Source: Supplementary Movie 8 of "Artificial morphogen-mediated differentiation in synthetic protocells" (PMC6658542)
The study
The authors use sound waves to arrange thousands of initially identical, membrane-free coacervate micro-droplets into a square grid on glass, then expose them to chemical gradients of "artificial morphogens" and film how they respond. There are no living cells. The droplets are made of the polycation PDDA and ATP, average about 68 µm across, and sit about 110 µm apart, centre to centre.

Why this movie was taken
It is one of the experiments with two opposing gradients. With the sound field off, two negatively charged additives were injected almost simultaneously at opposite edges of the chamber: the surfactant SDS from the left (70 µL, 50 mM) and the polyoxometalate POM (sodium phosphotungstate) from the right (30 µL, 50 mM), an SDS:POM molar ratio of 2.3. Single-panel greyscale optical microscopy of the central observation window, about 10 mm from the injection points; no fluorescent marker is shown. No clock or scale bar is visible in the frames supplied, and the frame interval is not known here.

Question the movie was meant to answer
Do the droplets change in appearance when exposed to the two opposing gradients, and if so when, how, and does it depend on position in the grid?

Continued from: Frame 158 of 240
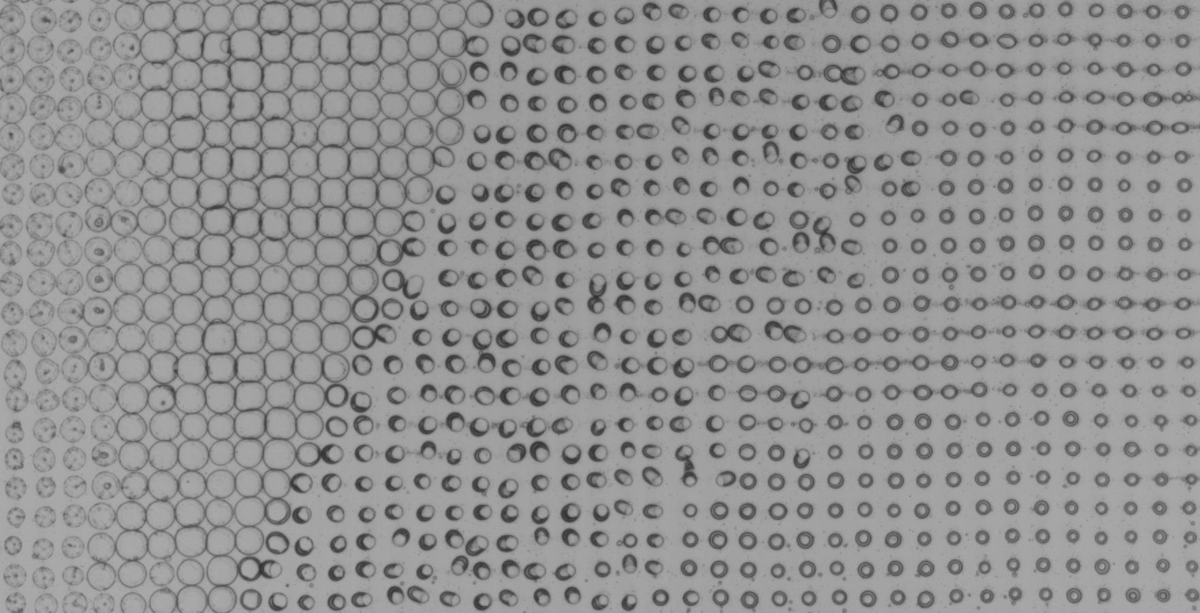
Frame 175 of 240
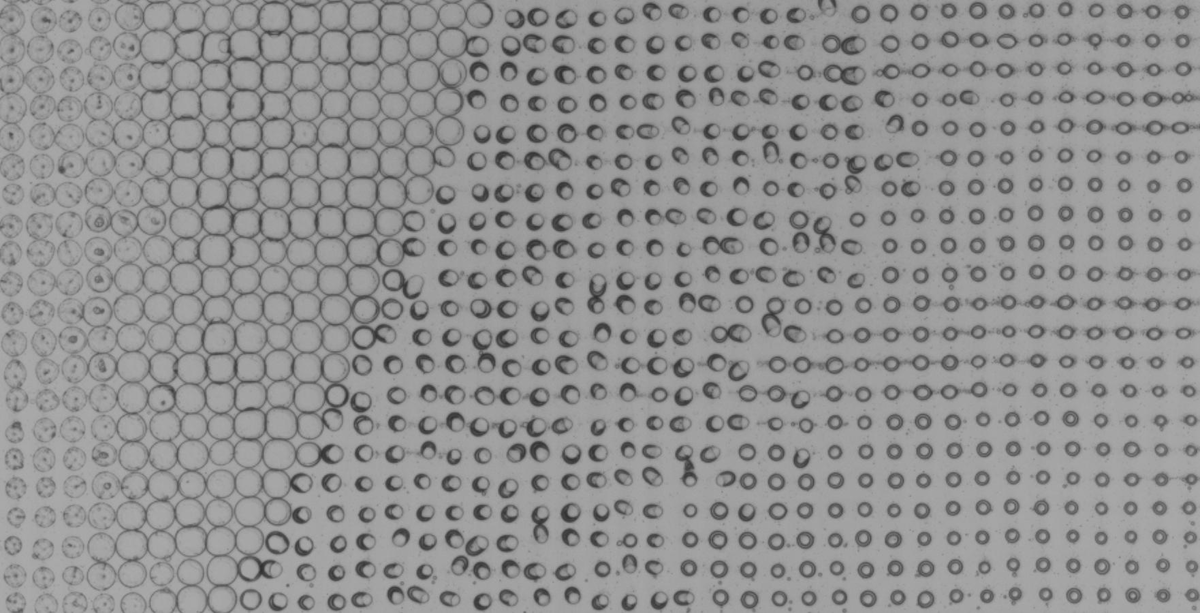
The protocells are mostly holding their zones, while individual droplets along the lobed border keep converting and show how the lobed form arises. At least eight rings converted in these frames, most of them clustered in the middle rows and two in the lowest rows, with one far along an upper row. One kept a centred vacuole at frame 158, thickened on one side by about frame 164, then bulged into a tilted, lobed body by about frame 167; others took three to ten frames. In most, the dark side faces SDS. An already lobed droplet stretched farther and came to touch one in the next row without visibly fusing. Most lobed droplets keep their shape, although a free liquid droplet should round up, so a stiffened skin or a balance of interfacial tensions probably holds them. The clustering suggests that neighbours reach a shared local threshold at about the same time.

The vesicle front barely moved, though one large border ring thinned on one side and bulged. On the SDS side, several fifth-column vesicles and one in the sixth gained specks or a central clump, and some shrank, so destabilisation continues inward. Compact rings nearest POM did not visibly change, which fits walls stiffened by POM.

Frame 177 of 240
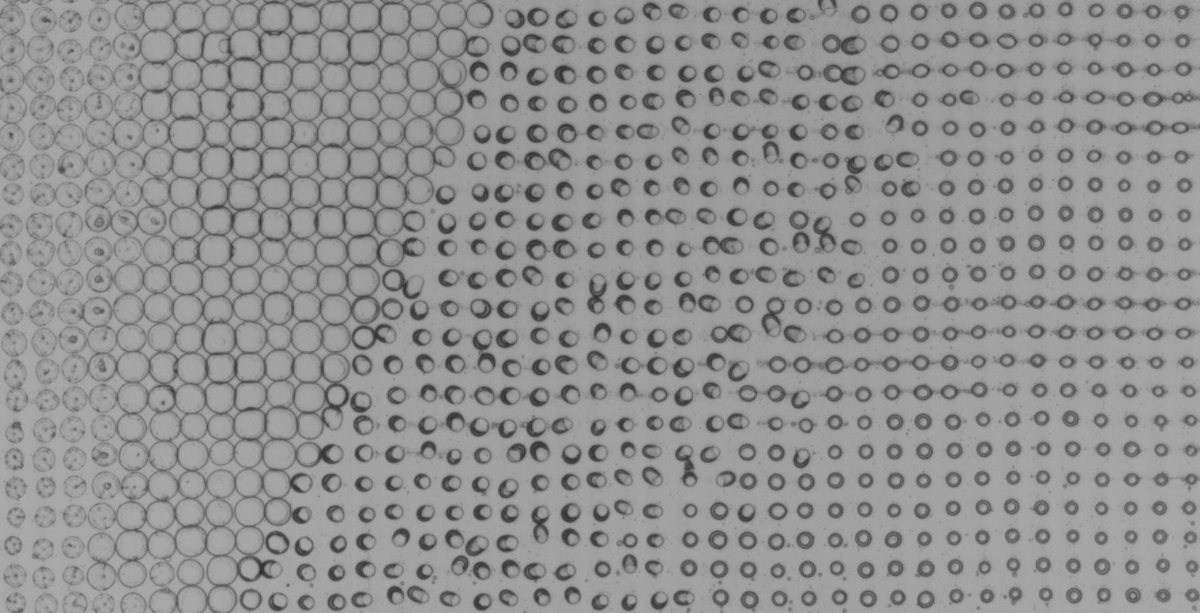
The protocells hold their zones over these two frames, but a handful are caught in mid-change. In the middle rows, a ring beside a recently lobed neighbour has turned into a dark crescent, and a lower-row ring has darkened on its thicker side. Both resemble the intermediate I described before a ring becomes lobed, so they may be next to bulge, although they could also stay as they are. At the vesicle border, one large ring with a thinned side stretched a little farther.

On the SDS side, two neighbouring fifth-column vesicles in the lower rows gained specks, one of them from a completely clear interior within a frame or two. Such a sudden speck fits a skin fragment or precipitate collapsing inward, probably under continued SDS exposure.

Most lobed droplets keep their shapes and tilts, including the pair touching across rows, which still do not visibly fuse. This supports a stiffened skin or balanced interfacial tensions. The pattern therefore changes through isolated single-droplet events rather than a front sweeping through.

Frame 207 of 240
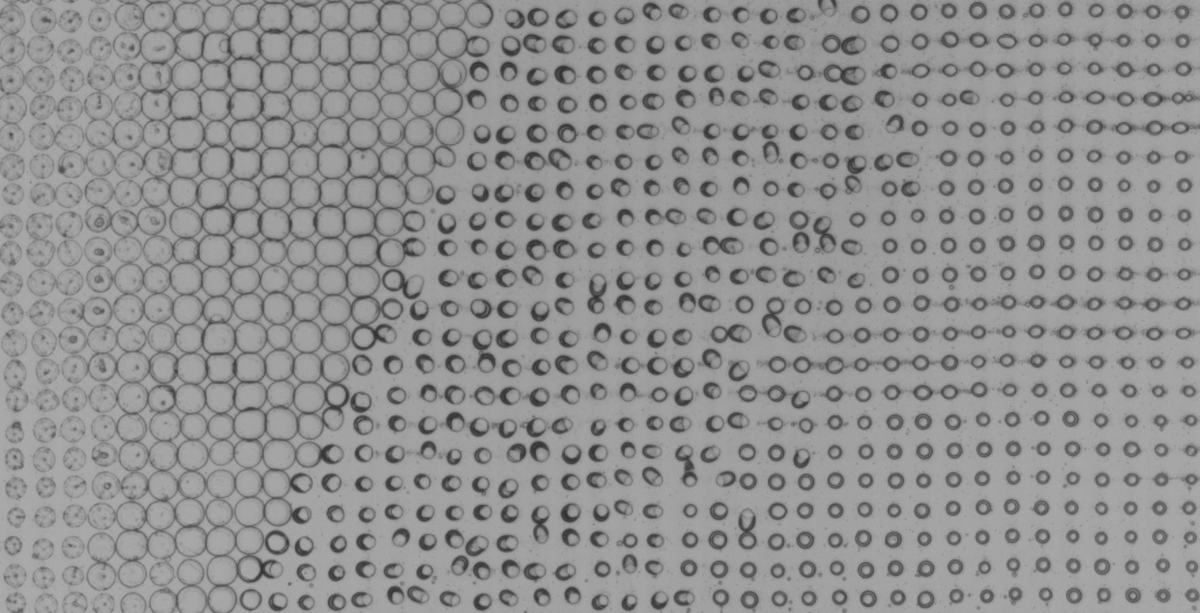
The protocells in the lobed zone are nearly static, apart from three late conversions. The lower-row ring with a lopsided wall darkened further on its thick side by about frame 182, and by frame 187 it had stretched into a lobed body reaching the ring in the next row. The middle-row crescent bulged into a tilted lobe by about frame 184, and a ring in an upper row, farther toward POM, thickened into a crescent on its SDS-facing side between about frames 184 and 192. All three then held their shapes to frame 207, without visibly fusing with neighbours. A quick jump followed by arrest fits a thin wall giving way, with a stiff skin or balanced interfacial tensions fixing the new form.

On the SDS side, destabilisation is now the more active process. In the upper rows, several sixth-column vesicles that were clear have shrunk, lost their squared contacts and gained specks or small clumps. Continued SDS exposure probably weakens their skins, releasing content and collapsing residue, though water loss could also shrink them.

The vesicle border and compact rings nearest POM did not visibly change.

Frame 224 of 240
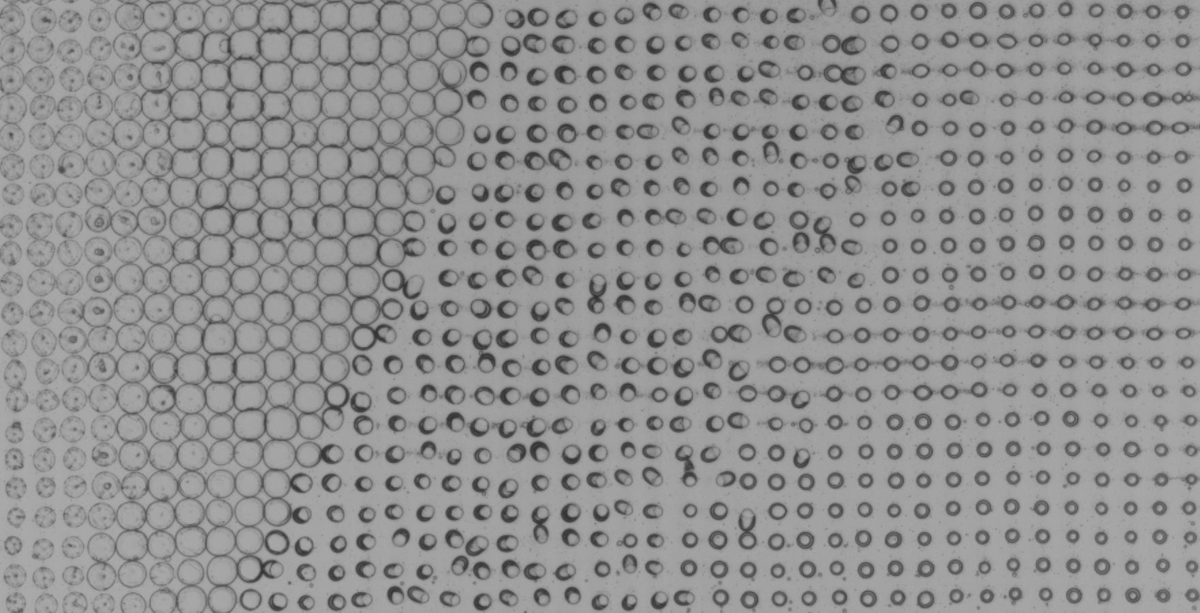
The protocells have almost stopped changing, and the position-dependent pattern is now close to arrested. Along the SDS-facing edge of the lobed zone, the vesicle border stays put. Farther toward POM, symmetric rings keep even walls beside strongly lobed neighbours, and no new conversion is evident. SDS-side destabilisation, the more active process in my last note, has slowed but not ended: a clear seventh-column vesicle in the top row gained a central speck by about frame 212, and its neighbour a fainter one. The disturbed zone thus still reaches one column farther inward there.

Near POM, some rings stay drawn to points where strung coacervate meets them along the rows. A freely flowing droplet should round up, so stiffened walls, perhaps PDDA–POM or PDDA–surfactant, or pinning by the strands or glass probably holds them. The arrest could mean that the gradients have flattened, available SDS and POM are largely bound, or the walls have become kinetically trapped. Stillness alone cannot distinguish these, or show that the pattern is at equilibrium.

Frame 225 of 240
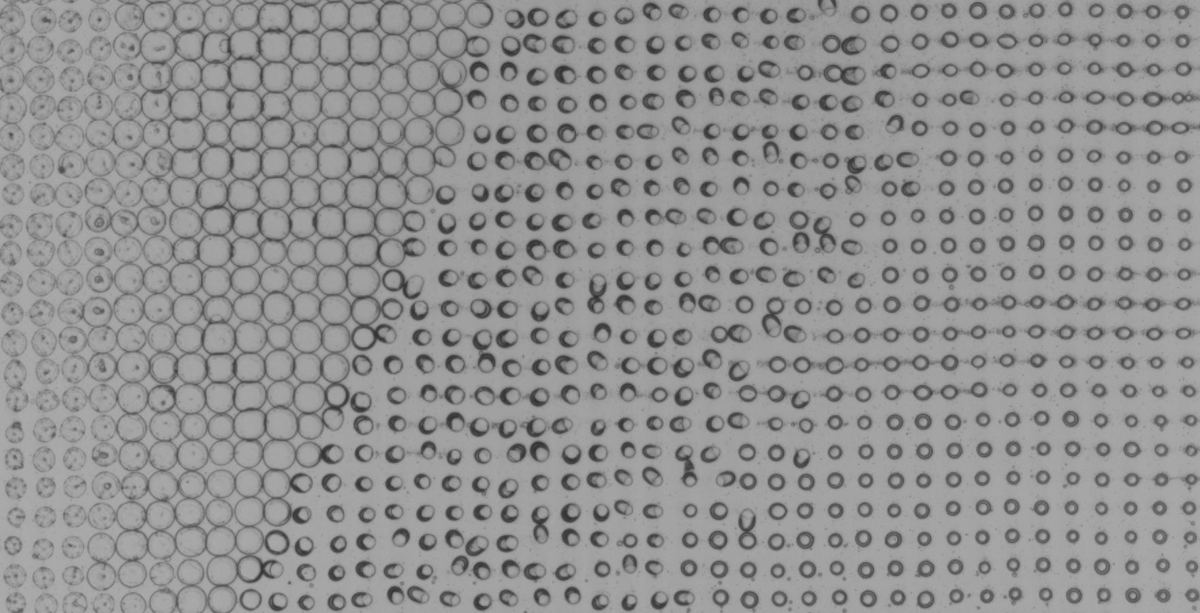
The protocells did not visibly change over this single frame, and every zone holds. At the vesicle border, where change would be easiest to catch, thick-walled rings still sit directly against thin, swollen vesicles without thinning or bulging. The lobed droplets beyond them keep the same tilts and dark caps, and the squared vesicles remain pressed together without visibly fusing.

The border therefore stays sharp, with few droplets caught between the thick-walled and swollen forms. That suggests swelling is a threshold-like switch in each droplet, probably set by the local balance of SDS and POM rather than by SDS alone: when the same study uses equal amounts of the two, lobed droplets extend to the SDS side and no packed field of swollen vesicles forms. The few thick rings left at the border may lie just below the threshold, or may be stalled because the remaining SDS is already bound. One frame is too short to rule out slow change.

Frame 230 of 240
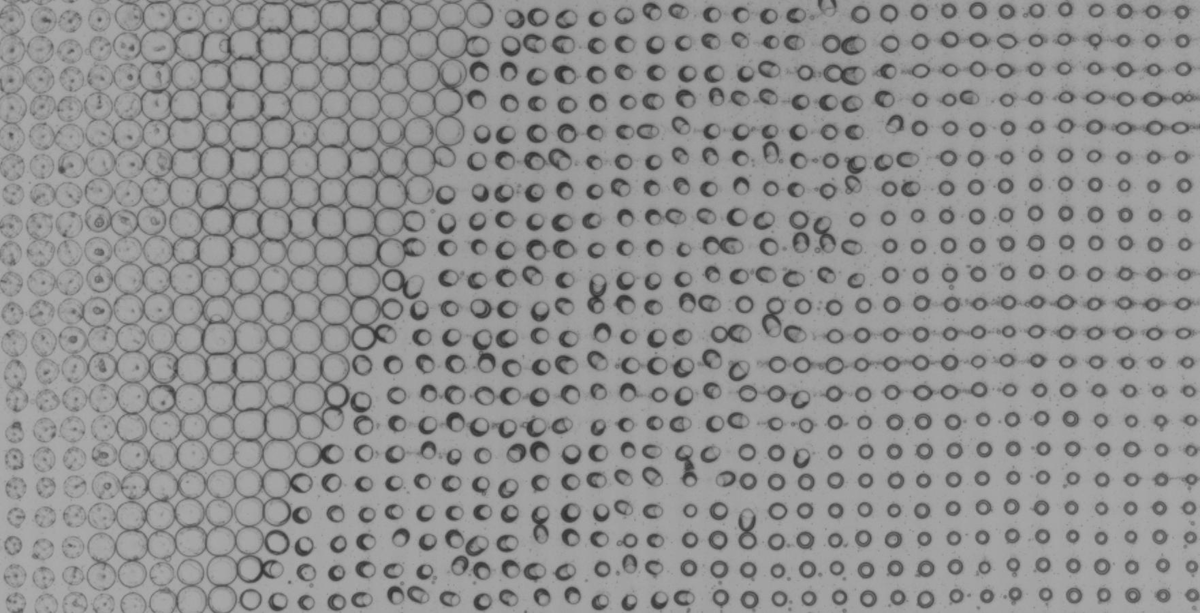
The protocells hold their zones over these five frames, from speckled remnants near SDS to compact rings near POM, but one vesicle on the SDS side destabilised. A clear sixth-column vesicle in the middle rows, which had an inner contour along its wall, acquired a dark streak and specks inside by frame 230. Probably part of its skin folded or detached inward, so skin failure continues one vesicle at a time after the rest of the pattern has arrested.

The rings nearest POM show no thinning, bulging or loss of the central vacuole. Those in rows threaded by strung coacervate are drawn to points along the strand, while rings in strand-free rows at the same distance from POM are round. Gradient position alone therefore cannot explain the points. The strands probably pull on or pin the droplets, although a stiffened wall could have locked in that shape.

The compact state covers droplets of different sizes. SDS being too scarce would not by itself produce these thick walls: in the same study's SDS-only gradient, the droplets farthest from SDS stay plain, clear discs. A POM-stiffened wall is therefore the better explanation.

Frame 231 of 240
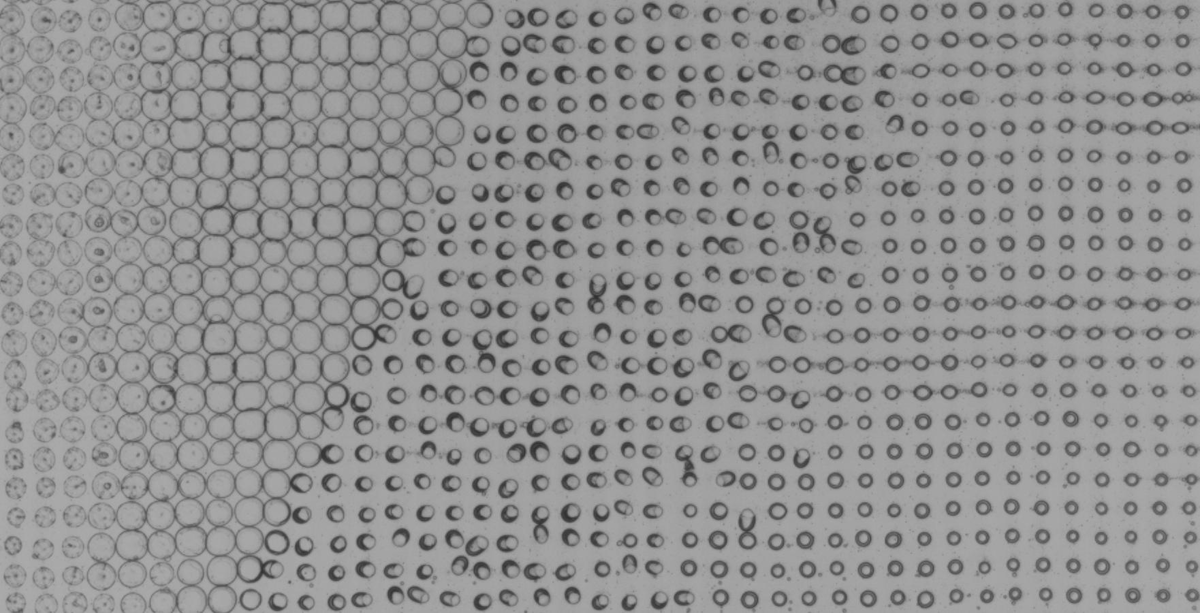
The protocells did not visibly change over this single frame, and the lobed droplets in the middle of the grid keep their outlines, tilts and vacuole positions. Two symmetric rings there also stay even-walled while touching lobed neighbours, so contact alone does not quickly trigger conversion or fusion.

With the pattern still, the orientation bias of the lobed zone is plain. About 85% of the lopsided droplets carry their dark cap on the SDS-facing side, with the clear vacuole displaced toward POM, although some caps point along the columns instead. The share has stayed between about four-fifths and 85% since the first crescents, so each droplet's direction is fixed when it converts. The gradient, or flow along it, therefore biases where a thin wall gives way. In the same study's POM-only gradient, the dark sides also tend to lie away from the POM source, whereas well-mixed POM gives balloons pointing many ways. A POM gradient is thus enough to produce such a bias; SDS on the opposite side may add to it here, and the frames cannot separate their shares.

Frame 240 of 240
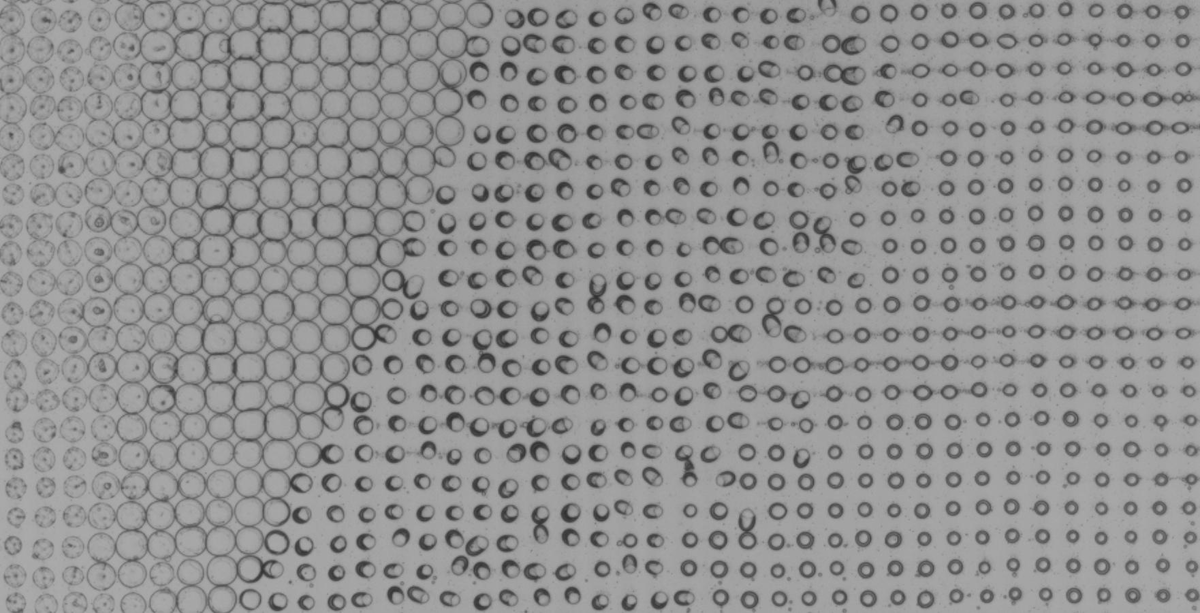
The protocells barely changed over these last nine frames. Compact rings toward POM keep their wall thickness and central vacuoles, those on strands stay pointed, and the lobed droplets and vesicle border hold. On the SDS side, the vesicle that failed just before gained a denser streak, and a clear, squared eighth-column vesicle abruptly showed a central speck in the last few frames. Destabilisation is therefore still creeping inward at the end.

The movie ends with a position-dependent pattern: speckled, shrunken remnants nearest SDS, then packed thin-walled vesicles, lobed droplets with off-centre vacuoles, and compact rings toward POM. The response spread from the SDS side, but the two forms nearest POM match those made by POM alone in the same study, and no SDS-only movie gives lobed droplets or clear swollen vesicles. POM is therefore very probably a partner in shaping most of the grid, with SDS adding the swelling and later collapse on its own side.

The vesicle border slants from about the sixteenth column in the upper rows to the eighth in the lowest. It follows how early each row reacted, and droplets just inside and outside it were equally large at the start, so delivery of the two anions probably placed it rather than starting size.

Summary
These protocells are membrane-free PDDA–ATP droplets that small anions can enter directly. In other work phosphotungstate binds PDDA at their surface, forming a membrane, and osmotic water entry opens a lumen (PMC6941959); SDS can also drive vacuole formation (PMC12462236). A few mottled droplets at the SDS edge cleared by frame 4. The lasting response began there at frames 43–48, crossed four columns by frame 60, took in ten more at about frames 61–64, then spread toward POM, faster in upper rows. Droplets speckled, darkened and opened vacuoles, which merged into single chambers by frame 98. By frame 128 many droplets on the SDS side had swollen into thin-walled vesicles pressed together, while the outermost three columns, swollen earlier, had shrunk and speckled again. Farther in, off-centre vacuoles produced lobed droplets; nearer POM, droplets became compact, thick-walled rings. Single rings kept converting at the lobed border until about frame 192. From frame 143 vesicles near SDS gained clumps and some shrank, a slow collapse that continued to the end. SDS and POM probably act together across most of the grid.

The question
Yes, droplets change, and their final form depends on position. Lasting change began at the SDS edge at frames 43–48, reached most columns by frame 98 and formed zones by frames 128–158. At frame 240 the order from SDS to POM is shrunken, speckled remnants, swollen vesicles, lobed droplets and compact rings. The movie answers whether, how and where, but gives timing only in frames. It cannot assign causes alone, and droplets already differed in size and contrast at frame 1. The study's companion movies help: POM alone gives the same specks, vacuoles, lobed droplets and compact rings, whereas SDS alone gives dark, opaque droplets and leaves distant ones clear. Spread from the SDS side does not rule POM out, because in a POM-only gradient the droplets farthest from POM react first. The authors' caption likewise assigns POM to all four final forms. The exact share of each anion on the SDS side remains unmeasured here.

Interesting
First, the vesicle border slants by about eight columns between upper and lower rows and closely follows how early each row reacted. It also roughly follows the dark-rimmed band at frame 1, but droplets just inside and outside the border started equally large. Uneven delivery of SDS and POM probably set it; I am fairly confident that size did not. Dyed tracers for flow and arrays with size shuffled by position would test it.

Second, lobed droplets form by sudden single-droplet conversions, yet about 85% of dark caps face SDS, away from POM, from the first crescents onward. POM-only gradients show a weaker bias away from POM, and well-mixed POM gives many directions. A wall instability steered by the POM gradient or flow is likely; SDS may add to it. Swapping the injection sides and measuring cap angles would test it.

Third, packed vesicles flatten against one another mostly without fusing, yet those nearest SDS later shrink and clump, reaching the seventh or eighth column in places by frame 240. A skin, perhaps PDDA with both POM and SDS, may stabilise them until excess SDS weakens it. The skin is likely, its composition and failure a guess. Fluorescent PDDA, osmotic shocks and SDS washout would test both.

